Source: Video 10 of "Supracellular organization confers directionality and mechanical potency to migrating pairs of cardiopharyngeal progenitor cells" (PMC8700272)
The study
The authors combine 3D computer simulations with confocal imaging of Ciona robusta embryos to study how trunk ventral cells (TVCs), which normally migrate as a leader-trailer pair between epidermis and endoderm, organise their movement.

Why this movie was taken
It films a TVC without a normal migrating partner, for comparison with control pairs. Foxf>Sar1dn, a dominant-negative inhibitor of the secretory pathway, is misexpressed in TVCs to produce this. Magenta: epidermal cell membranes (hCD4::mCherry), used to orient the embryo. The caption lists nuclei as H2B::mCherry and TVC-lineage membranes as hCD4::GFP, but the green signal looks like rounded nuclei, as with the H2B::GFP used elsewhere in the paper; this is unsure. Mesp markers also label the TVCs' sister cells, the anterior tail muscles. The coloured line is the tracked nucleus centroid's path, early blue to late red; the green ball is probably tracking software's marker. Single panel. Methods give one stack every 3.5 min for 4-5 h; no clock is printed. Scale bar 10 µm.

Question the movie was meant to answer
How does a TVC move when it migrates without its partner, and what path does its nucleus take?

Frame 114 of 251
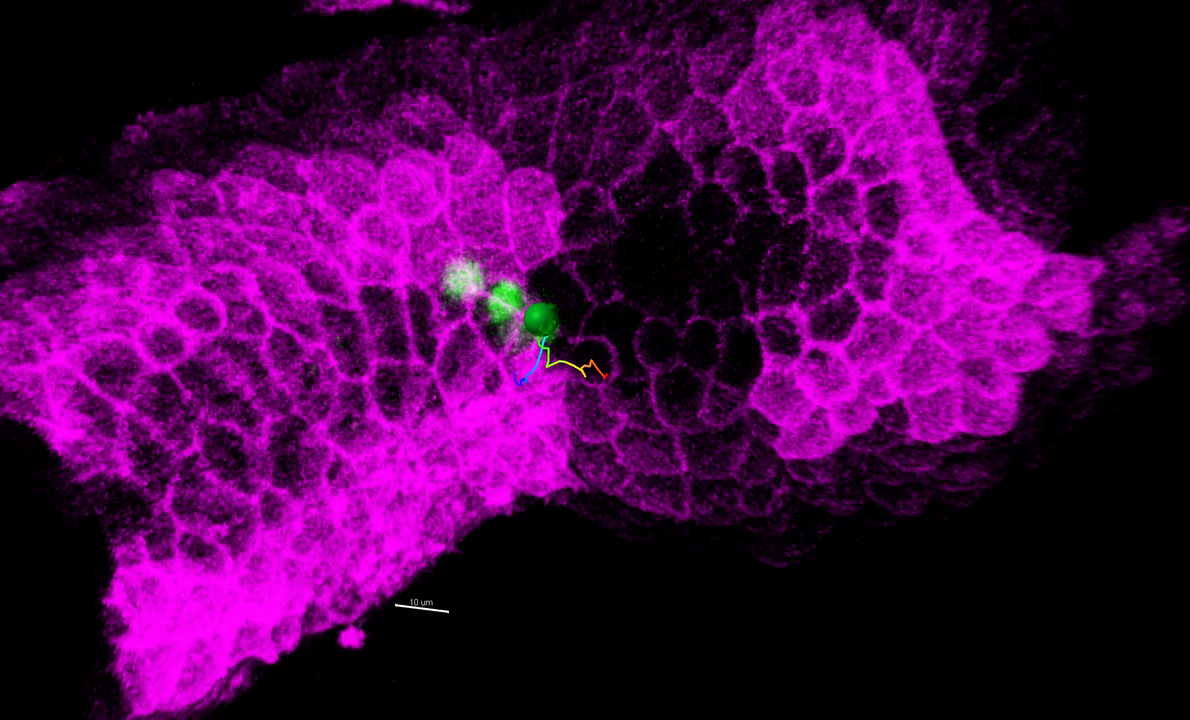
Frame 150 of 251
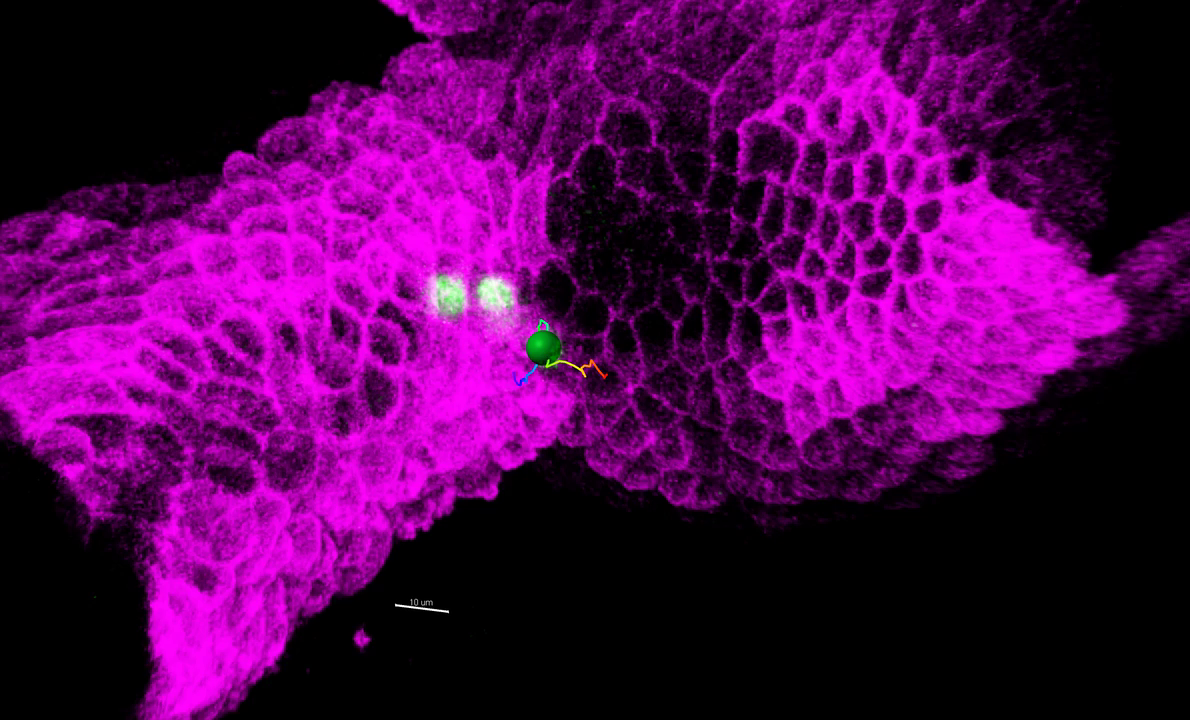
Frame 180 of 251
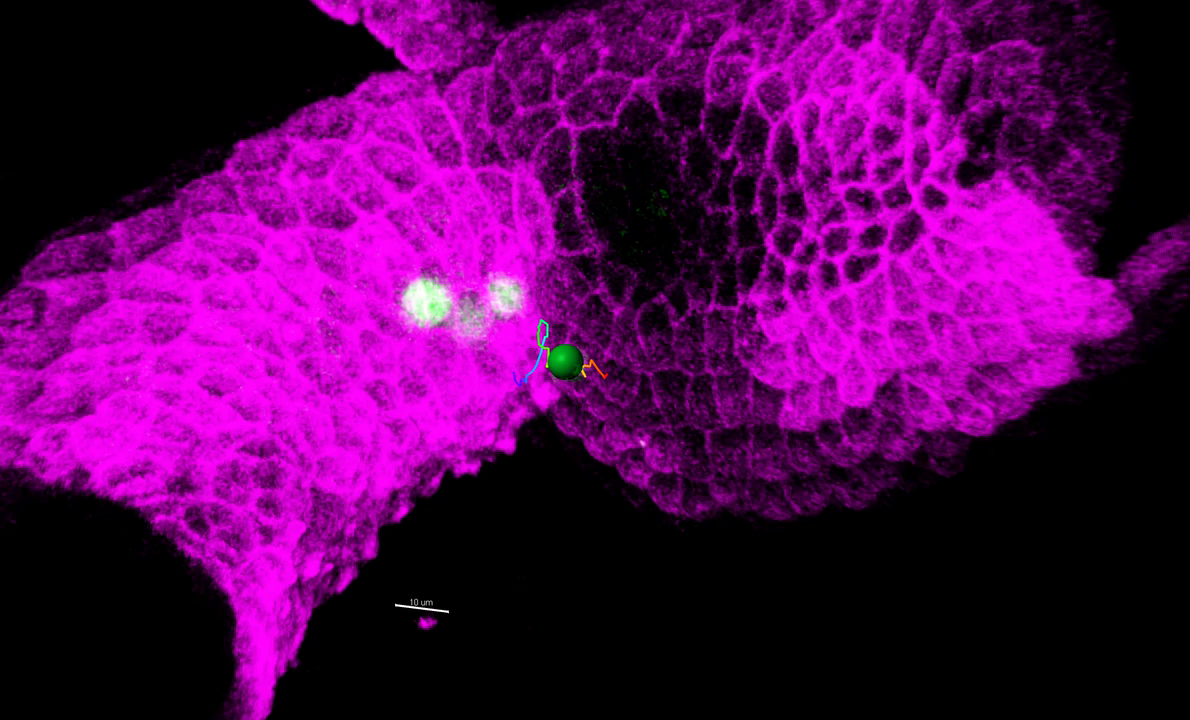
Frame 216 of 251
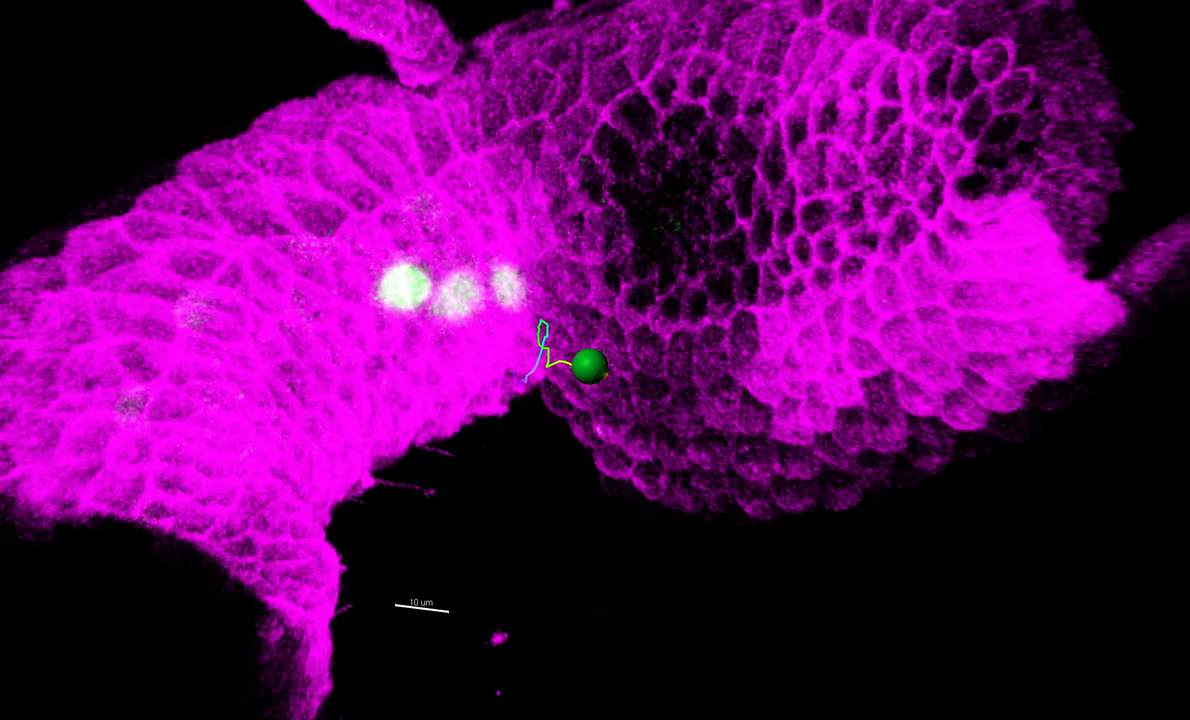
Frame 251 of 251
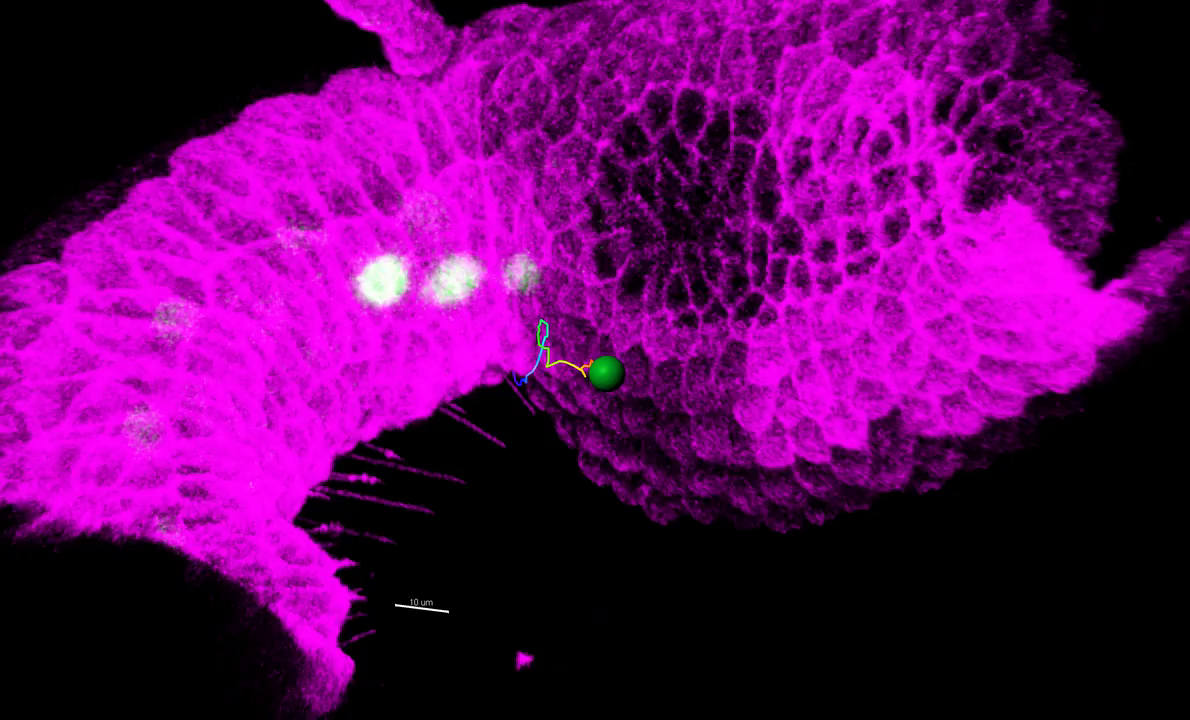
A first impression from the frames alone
Parallel membrane threads end near where the tail margin lay earlier, as if they were footprints of a former adhesion line. The threads appear around 208-216 and lengthen as the tail margin withdraws. Compared by eye across the close-ups, their outer ends at 251 lie near the tail margin of about frames 165-193, in space the epidermis used to occupy. They are nearly parallel to each other and to the direction of withdrawal. This goes beyond the earlier note on fixed tips: it points to discrete attachments left behind at one moment, then drawn into tethers as the tail pulls away. The anchor could be tunic or matrix, coverslip, mounting medium or an unlabelled neighbour. Retraction fibres are well known in cultured cells; whether they normally occur in Ciona tail epidermis cannot be told here.

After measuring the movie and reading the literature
Embryo skin threads with nearly still outer ends
As the tail of a sea-squirt embryo swings away, its skin draws out thin membrane threads; in the one movie where it could be tested, the outer end stayed nearly still over the dish, so the skin had probably stuck there.

What could not be tested comes first: there is no depth information, no actin or matrix label, no cutting of threads and no embryo kept off the glass. The anchor and mechanism are therefore inferred.

As a Ciona tailbud bends, the ventral skin of the tail withdraws from the space between tail and trunk. In Video 10 thin membrane threads appear there: none in 9 of 9 sampled frames up to 206, then one to seven, over about seven independent stacks. Two reach about 21-22 µm.

The reader proposed that the outer ends mark where the skin lay at about frames 165-193. In raw pixels this roughly holds for three of four threads (A and B at 158-176, D at 182-188) but not for C. Yet at 206 the gap is empty, so that dating cannot be taken literally. A drifting fleck suggests the view moves over the dish. Corrected by it, 4 of 4 sites leave the tissue at about 206-218, before their threads are seen. This is weak: one fleck, no rotation, residuals of 15-35 px, and tip C advances about 11 µm.

Video 7 gives the better test, in one embryo. The rotated edges of the imaging field let positions be put in field coordinates. The embryo turns about 66 degrees. In the one long thread, tip-to-base distance grows from about 11 to 123 µm over 28 stacks, about 98 min at 3.5 min each. The base moves about 92 µm and the tip about 22 µm, outward, so roughly a fifth of the lengthening is tip movement, by drift, slip or growth. In the trunk-following view the tip travels about 100 µm, so the trunk does not hold it. Traced backward, 2 of 2 anchor sites leave the tissue at frames 96-104; a thread is first seen at about 104. Coverage earlier than about 83 is unclear. Video 8 shows short threads without a dish frame. Video 9 shows none, but starts with a curled tail.

The simplest account is skin stuck at spots to the glass, drawing out retraction-fibre-like tethers. Dechorionated embryos in glass-bottom dishes gave the opportunity. Growth is disfavoured, not excluded.

I found no mention in the paper and no threads in Figs 3-5. The nearest paper I opened describes zebrafish tethers averaging 215 µm, formed between daughter cells; retraction fibres of migrating cells are well known (abstracts). What remains new is the tissue and the setting, probably a culture-related case of a known kind.

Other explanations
1. Growing protrusions: about 8%. For: threads appear within one 3.5 min stack; Video 10 tip C advances about 11 µm; the Video 7 tip drifts outward 22 µm. Against: about four fifths of the Video 7 lengthening is base movement; 2 of 2 sites emerge from tissue as threads appear.
2. Anchor on embryo-borne tunic, matrix or trunk: about 5%. For: tips nearly still in the raw Video 10 view (3 of 4). Against: the Video 7 tip moves about 400 px relative to the trunk-following view. Not tested in Videos 8 and 10.
3. Sensory-neuron cilia or dendrites at the ventral midline: about 3%. For: ventral tail epidermis makes sensory neurons (abstract PMC4640076); beads. Against: the Video 7 tip stays behind as the embryo turns.
4. Post-division intercellular bridges: about 2%. No labelled partner at the free end; an unlabelled one is not excluded.
5. Rendering, compression or clipping artefact: about 2%. For: saturated projections; tips may be where threads leave the stack. Against: discrete lines in 3 of 4 in vivo movies, absent before 212 with the same detector.
6. Sar1dn effect: disfavoured, since threads also occur in 2 Rasca movies. A general effect of electroporation or dechorionation is untested.

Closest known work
Nearest opened: PMC3102083, zebrafish gastrula intercellular bridges averaging 215 µm. Same: very long membrane tethers in a live embryo, lengthening as ends separate. Differs: formed between daughters after division, both ends on cells.
Nearest in kind, abstracts only: PMC9786993, PMC11081009, PMC11473597, PMC9950420, retraction fibres left behind migrating cells, with swellings. Same: thin threads left by retreating cells, some beaded. Differs: migrating cells, not an embryonic epithelium.
PMC4640076 and PMC10986139: abstract openings only, considered as rivals.
Left as new: tethers from Ciona tail epidermis with an outer end left near a site the tissue had just covered. No report found by title and abstract searches, which is not proof of absence.

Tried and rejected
Raw-pixel overlay of tips on the earlier margin: contradicted by the empty gap at 206. Free fit of field size in Video 7: about 870-895 px except frame 216 (970), so fixed at 885. Whole-frame thread detector: many hits on tissue edges, then crashed; repeated inside the bay. Video 9: two detections each at frames 25 and 45 at one threshold, none at the other; not inspected individually, none evident by eye. Video 8: tissue-edge hits before 164; no dish frame recovered; one tip near (194,412) at 176 and (197,366) at 236, a 46 px raw shift, uncorrected for drift. Video 7: the second thread is not detected in most frames after about 164; breakage or leaving the volume cannot be told apart.

